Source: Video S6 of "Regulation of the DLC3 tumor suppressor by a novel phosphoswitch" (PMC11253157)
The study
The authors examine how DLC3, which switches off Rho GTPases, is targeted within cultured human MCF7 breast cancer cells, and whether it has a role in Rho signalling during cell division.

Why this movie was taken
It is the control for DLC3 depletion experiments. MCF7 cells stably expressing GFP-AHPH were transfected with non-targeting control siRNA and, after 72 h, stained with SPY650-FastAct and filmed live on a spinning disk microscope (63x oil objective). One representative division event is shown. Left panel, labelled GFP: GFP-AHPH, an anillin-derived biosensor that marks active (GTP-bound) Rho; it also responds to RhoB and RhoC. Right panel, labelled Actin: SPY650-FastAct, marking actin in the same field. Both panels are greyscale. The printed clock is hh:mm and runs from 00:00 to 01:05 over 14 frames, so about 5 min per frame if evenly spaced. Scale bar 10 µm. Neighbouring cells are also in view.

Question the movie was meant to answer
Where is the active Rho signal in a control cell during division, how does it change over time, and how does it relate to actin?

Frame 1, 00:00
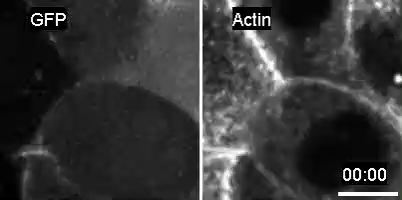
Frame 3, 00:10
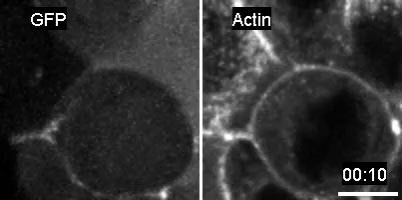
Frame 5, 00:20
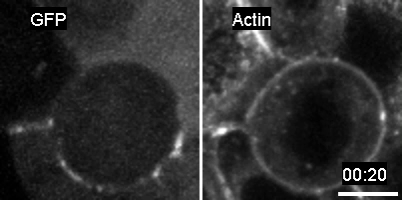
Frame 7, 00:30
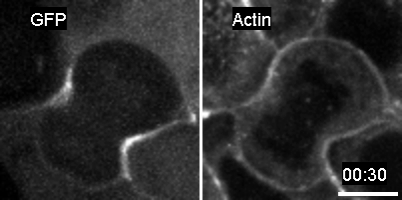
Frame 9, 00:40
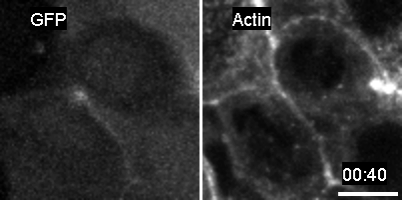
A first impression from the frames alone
Both furrow flanks form at or beside contact vertices that already carried active Rho before anaphase. Seen: two AHPH patches on the lower-right border can be followed from 00:10 to 00:25. They become the two corners of a flattened facet shared with one neighbour, and at 00:30 that facet folds in as the lower-right furrow. On the other flank, the left-hand neighbour-neighbour contact, AHPH-positive since 00:00, meets the cell close to where the upper-left furrow appears. Known: the spindle is the main cue for the equatorial Rho zone, and in some epithelia tricellular junctions orient the spindle. Inference: pre-existing Rho-rich vertices may bias furrow position, anchor it, or let a neighbour enter. The alignment may also be chance, or the spindle may have been placed relative to these contacts. The notes describe these patches as not forming an equatorial pair, so their later position deserves a second look.

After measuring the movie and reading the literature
Rho-rich corners do not mark this cell's furrows
In one dividing breast cancer cell, bright spots of active Rho sit at cell corners before division, but both cleavage furrows come to peak on the stretches between corners, and the corners match the furrow positions no better than chance would.

What is missing comes first. The movie has no spindle or junction marker, no vertex was removed, and only two divisions (this one and mmc9) have corners clear enough to test. Cause is therefore untested.

Before this control cell divides, active Rho sensor (AHPH) is concentrated at corners where it meets its neighbours. The first reader saw this correctly: three foci keep their places around the cell within 12 degrees from 00:10 to 00:25, and two of them bound the facet that folds in at 00:30.

The claim that both furrows form at or beside those corners holds for at most one of two. On the lower right, sensor at 00:30 peaks between the corners, though the tip is only 13 to 21 degrees from one of them and that cortex was already fairly rich in sensor. On the upper left, the new zone arises on one of the dimmest stretches, rising from 52 to 230 grey levels, 7.1 um from the left corner and slightly nearer to a corner with no focus. Averaged, tips lie 32 degrees from the nearest Rho-rich corner; random axes give 34, and about half do as well. A cell with several corners will usually have one near a furrow. A further patch at lower left preceded no furrow.

In mmc9, a DLC3-depleted cell, the two tips lie 49 and 55 degrees from the nearest Rho-rich corner. In mmc8, also depleted, earlier sensor and furrow profiles correlate weakly and positively (0.23 to 0.36), which leans toward the claim but is not beyond chance (rotation p 0.11 to 0.33). In mmc10 and mmc11, where DNA is stained, the furrow plane lies within 9 degrees of the metaphase plate.

In the main movie an actin-excluded central zone, presumably plate or spindle, turned from 60 to 114 degrees while the corners stayed put; the furrow plane was 135 degrees. That fits a spindle-placed furrow, but the zone is a proxy, was still 21 degrees off, and anaphase onset fell in a five-minute gap.

The ordinary account is best: standing junctional Rho at corners plus a fresh equatorial zone. Corners may help orient the spindle, as published for other epithelia; this cannot be tested here and would not need Rho. The paper prints the 00:30 frame and reports sensor at furrow and midbody, without discussing corners. Its figure uses projections, so overlapping membranes or neighbours may add to corner brightness. The foci are real; their proposed role is unsupported, and the finding scores low.

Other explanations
A. Rho-rich vertices bias or anchor the furrow (about 7%). For: lower-right tip 13-21 deg from an AHPH vertex; weak positive profile correlation in mmc8. Against: chance-level in the main cell, upper-left tip on dim cortex, mmc9 opposite. A weak bias is not excluded with 2 testable divisions.
B. Vertices or junctional cues orient the spindle, which then sets the furrow (about 15-20% as a contribution, compatible with the best explanation). For: known in other epithelia; the dark zone turns while corners stay. Against: no spindle or LGN marker; needs no active Rho. Not testable here.
C. A neighbour pushes in at the flattened lower-right facet (about 10%). For: the facet is flat at 00:25. Against: the unflattened opposite side also furrows by 00:30.
D. Foci look bright because several membranes overlap or because the Rho belongs to neighbours (likely contributes). Against a pure membrane effect: the bright right-hand actin spot at 00:10-00:20 is not matched by the GFP peak. Ownership is unresolved.

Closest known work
PMC6381790 (opened), the nearest: in Xenopus tissue division orientation is best predicted by tricellular-junction positions, needing cadherin and LGN; it cites Bosveld 2016 for fly Mud (not opened). Same: corners and division axis. Differs: spindle orientation, not Rho or furrow at corners.
PMC5216124 (opened): E-cadherin recruits LGN/NuMA to contacts and orients spindles in MDCK. Differs: no Rho.
PMC9683116 (opened): endogenous anillin on the metaphase cortex of HEK293, HCT116 and MDCK, then equatorial 4-8 min after anaphase onset. Same: cortical signal before an equatorial zone. Differs: full anillin; no vertex analysis in the passages read.
PMC2680336 (abstract only): anaphase microtubules give the furrow position cue through RhoA.
Left as new: only that AHPH foci sit at corners of a mitotic MCF7 cell, a descriptive detail.

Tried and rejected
First profile correlations: main -0.20 to -0.51, mmc9 -0.03 to -0.09, mmc8 +0.40 to +0.63 (rotation p 0.01-0.07, which would favour the claim). Rejected because the automated outline missed furrows at the furrow frame; repeated with hand outlines: main 0.01-0.18, mmc8 0.23-0.36 (p 0.11-0.33), mmc9 +0.39 to +0.40 in three frames (p 0.06-0.09) and -0.12 in the last. The mmc9 top sectors include 118-128 deg, where the outline crosses the printed GFP label, so its positive values are suspect. mmc11 frame 3 DNA axis unusable (anaphase, aspect 1.12). Ring GFP in mmc10/11 catches neighbours and is saturated in mmc11; not used. Dark gaps beside the mmc10 cell may be low-expressing neighbours, so it is not a contact-free control.

